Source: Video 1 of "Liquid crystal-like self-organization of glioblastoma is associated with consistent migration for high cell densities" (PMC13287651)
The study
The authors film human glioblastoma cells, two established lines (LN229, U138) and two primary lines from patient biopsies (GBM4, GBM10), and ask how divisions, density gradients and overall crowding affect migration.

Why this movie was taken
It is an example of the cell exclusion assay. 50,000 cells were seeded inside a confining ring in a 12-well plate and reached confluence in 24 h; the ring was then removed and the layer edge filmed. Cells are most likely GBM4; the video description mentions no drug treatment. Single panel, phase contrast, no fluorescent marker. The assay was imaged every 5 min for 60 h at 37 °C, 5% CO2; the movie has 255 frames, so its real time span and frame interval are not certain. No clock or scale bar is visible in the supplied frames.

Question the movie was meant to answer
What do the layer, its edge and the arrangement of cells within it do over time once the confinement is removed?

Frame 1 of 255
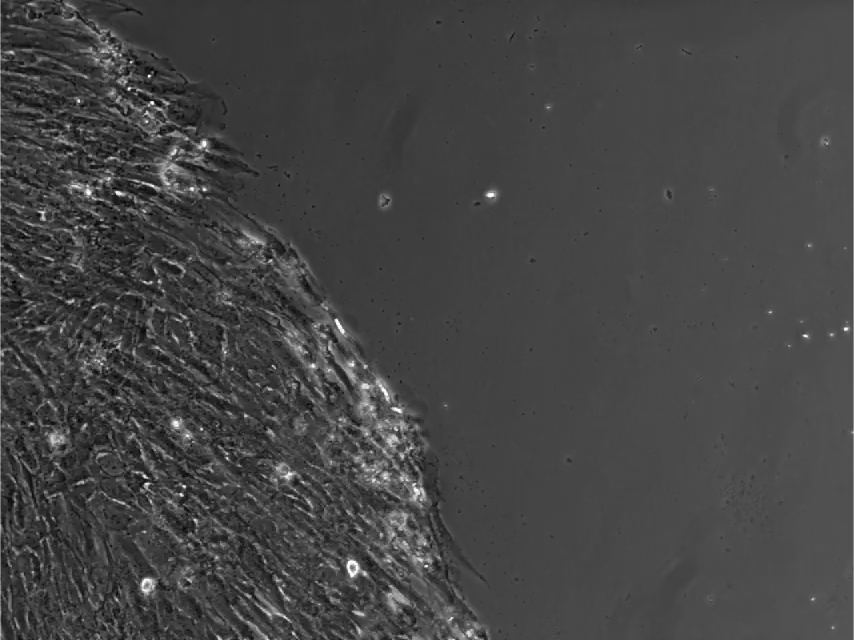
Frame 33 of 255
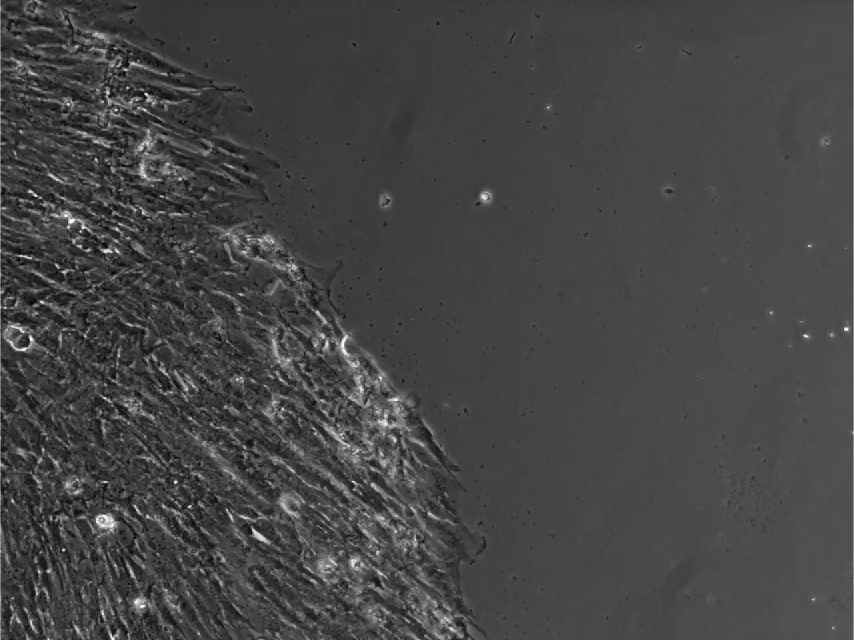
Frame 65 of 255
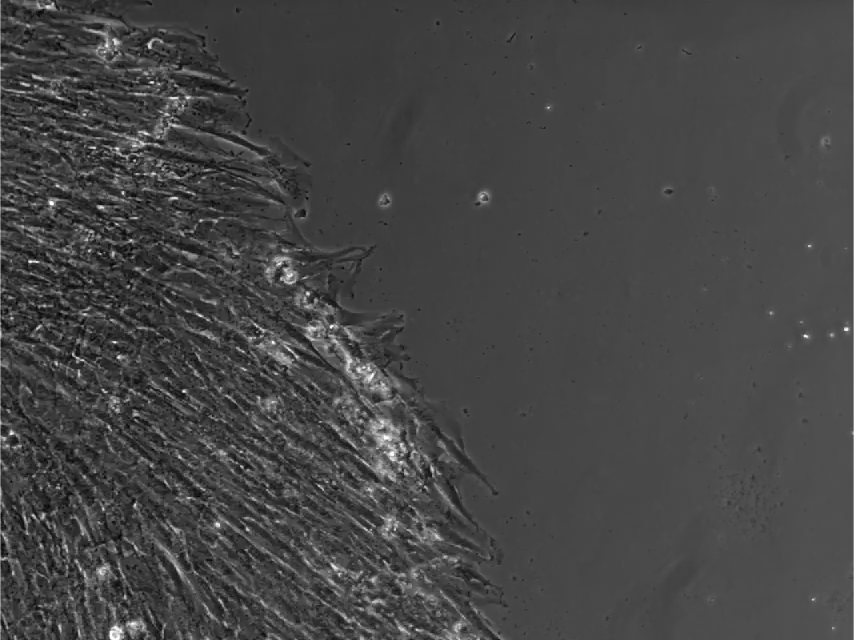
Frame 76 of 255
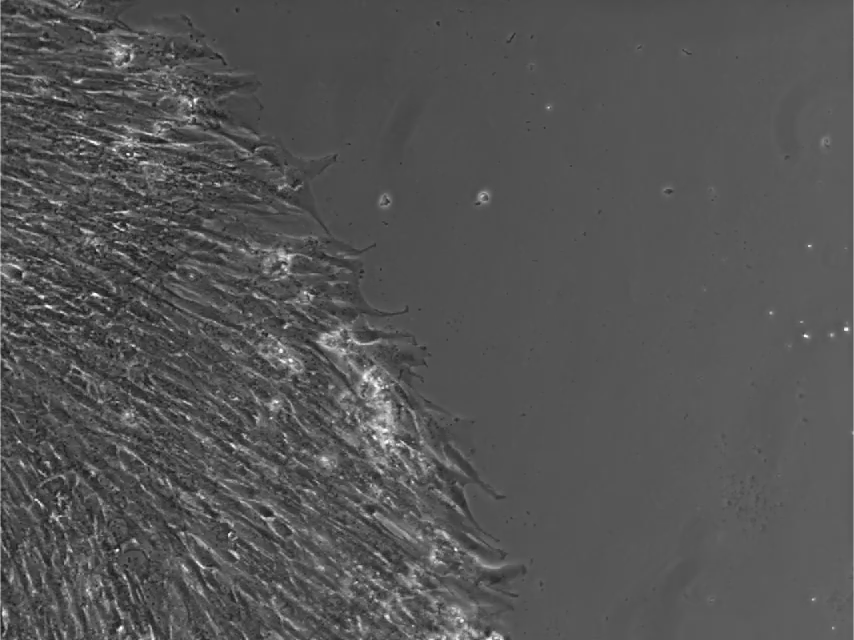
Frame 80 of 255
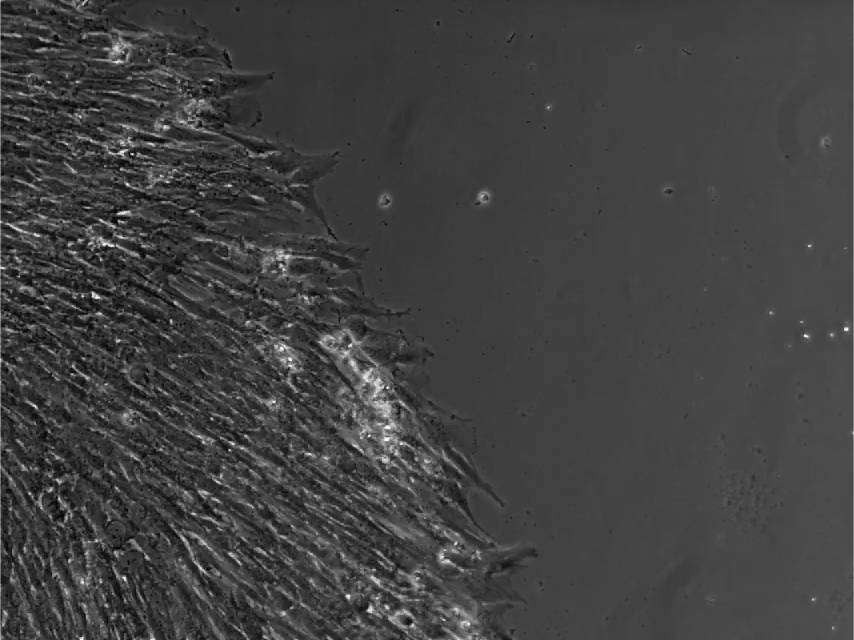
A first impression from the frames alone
Neighbouring lanes move in opposite directions behind an advancing edge. Seen: while edge cells protrude outward, much of the tissue just behind the lower edge moves back into the layer and deeper cells on a similar axis move toward the edge. The inward movement returns around frames 97-124, long after any recoil from ring removal should have ended, and outward flow dominates by the end. Established: dense spindle cells with nematic order can form antiparallel streams, as reported in neural progenitor cultures. Inference: alignment fixes the axis of movement but not its sense, so the edge does not simply pull the layer out. The late change to mostly outward flow would then be a gain of polarity, perhaps as crowding eases.

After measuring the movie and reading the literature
Some cells flow inward behind an advancing edge
In one film of aligned brain-tumour cells released from a ring, most tissue just behind the lower front moved back into the sheet at first, and one small patch did so again later, while deeper tissue moved outward along the same axis.

The tests that would decide the cause could not be run: tracks of single nuclei, a second ordered layer with an edge, and measures of density, polarity or force. What follows is flow in one movie.

In that movie the layer of aligned spindle cells does not simply pour outward. In the first two of 16 time windows (frames 1-33), 72% and 66% of the band behind the lower edge moves inward, while deeper tissue moves outward. Space-time streaks of real features agree, and the background is steady.

The first reader's account needs narrowing. The lower band's mean is outward in the other 14 windows. The band behind the upper edge was balanced, not inward. The return near frame 97 barely shows in the whole band (39% inward, against 36% just before); it is clear in one patch, which is inward in 16 of 32 short windows and so reverses repeatedly, while the deep box is inward in only 1 of 32. Early domains are broad patches; narrow lanes emerge later.

The leading explanation, at about even odds, is streaming in both senses along a shared axis, with the edge zone included. Order is high (0.74-0.79), and both confluent ordered movies opened show two-way motion, though one was unbalanced midway. The source paper reports antiparallel streams in such layers.

Three results count against it. A weakly ordered exclusion movie, MOESM3, starts with nearly the same inward mean at its edge (-0.16 against -0.18); MOESM1 is outward. Sliding boundaries are common in the main movie (59-84%) but also in these weakly ordered ones (45-74%). And the inward bias is tied to the edge and the start. Slow rearrangement after ring removal is therefore a near-equal rival for frames 1-33. It does not explain the later patch, and the lower edge was advancing at 3 of 5 levels meanwhile, though it retreated locally at others or later.

The outward shift is seen. Polarity gain or easing crowding as its cause is untested.

Fig. 4, the exclusion-assay figure, plots no signed flow. Supplementary Fig. 6, a speed map by distance from the front, could not be displayed and may hold related data. Beyond the source, antiparallel streams are known on grooved endothelium, and negative-velocity regions behind advancing epithelial edges. What remains new is one example of two-way flow behind the free edge of an ordered tumour layer: a modest extension. Signed flow against distance from the edge in the authors' other GBM4 and U138 exclusion fields would test it.

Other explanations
1) Slow rearrangement after ring removal, for the frames 1-33 phase (about 40%). For: immediate onset, beside a piled-up rim; both bands turn outward by frame 33 (upper mean -0.08 to +0.51); similar early mean in MOESM3. Against: upper band was balanced, not inward; MOESM1 was outward; the lower edge advanced at 3 of 5 levels in 24 frames (+24, +20, +16 px) and changed by -4 px at 2 of 5; the later patch needs another cause. Supporting retraction, the edge at y=400 did retreat about 24 px between frames 65 and 81, and at y=600 by 8 px by frame 33. 32 frames is 2.7 h if 5 min per frame, but the interval is uncertain. 2) Backward velocity waves (about 8%). For: repeated reversals of the patch. Against: the deep box is outward in 31 of 32 windows. 3) Drift, flicker or texture artefact (about 2%): checks argue against. Possible contributors not separated: two overlapping cell layers; pulling by rounded cells, seen in the patch at about frames 115-123, after the flow began.

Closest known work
Nearest: PMC13287651 (source, opened in passages): same cells, antiparallel streams in confluent layers without an edge. Left as new: opposite flows in the zone behind a free edge, in 1 movie. PMC9120158 (opened, passages): antiparallel endothelial streams on microgrooves, 100-150 um wide, without sustained polarity; its wound-edge cells are polarised and were fixed after 4 h; axis is imposed by grooves. PMC5990758 (opened, passages): epithelial sheets have backward-propagating velocity waves, and divisions give more regions of negative velocity, so local inward motion behind an advancing edge is itself known; differs in being epithelial. PMC11095212 (opened, passages): glioma oncostreams in vitro with neighbours in opposite directions; no free-edge flow in passages read. Title and abstract only: PMC11923915 (neural progenitors moving back and forth as nematics), PMC7244185 (glioma stream model), PMC9818602 (same group's jamming study).

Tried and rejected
Drift and duplicated frames: excluded. Head-on convergence as the dominant boundary: 10-23%. Recoil of the whole edge: not seen, although local retreat occurs. Layer-wide return at 97-124: rejected, one patch. Lanes from the start: only weak support. Shear boundaries as a sign of ordered streaming: rejected as a specific test, since weakly ordered movies also show them. Early inward flow as unique to the ordered layer: rejected, MOESM3 has a similar edge-normal mean. Order does separate the movies: axis/cross-axis ratio 2.1-3.3 in main against 1.5-2.0 in MOESM3 and 0.9-1.1 in MOESM1.

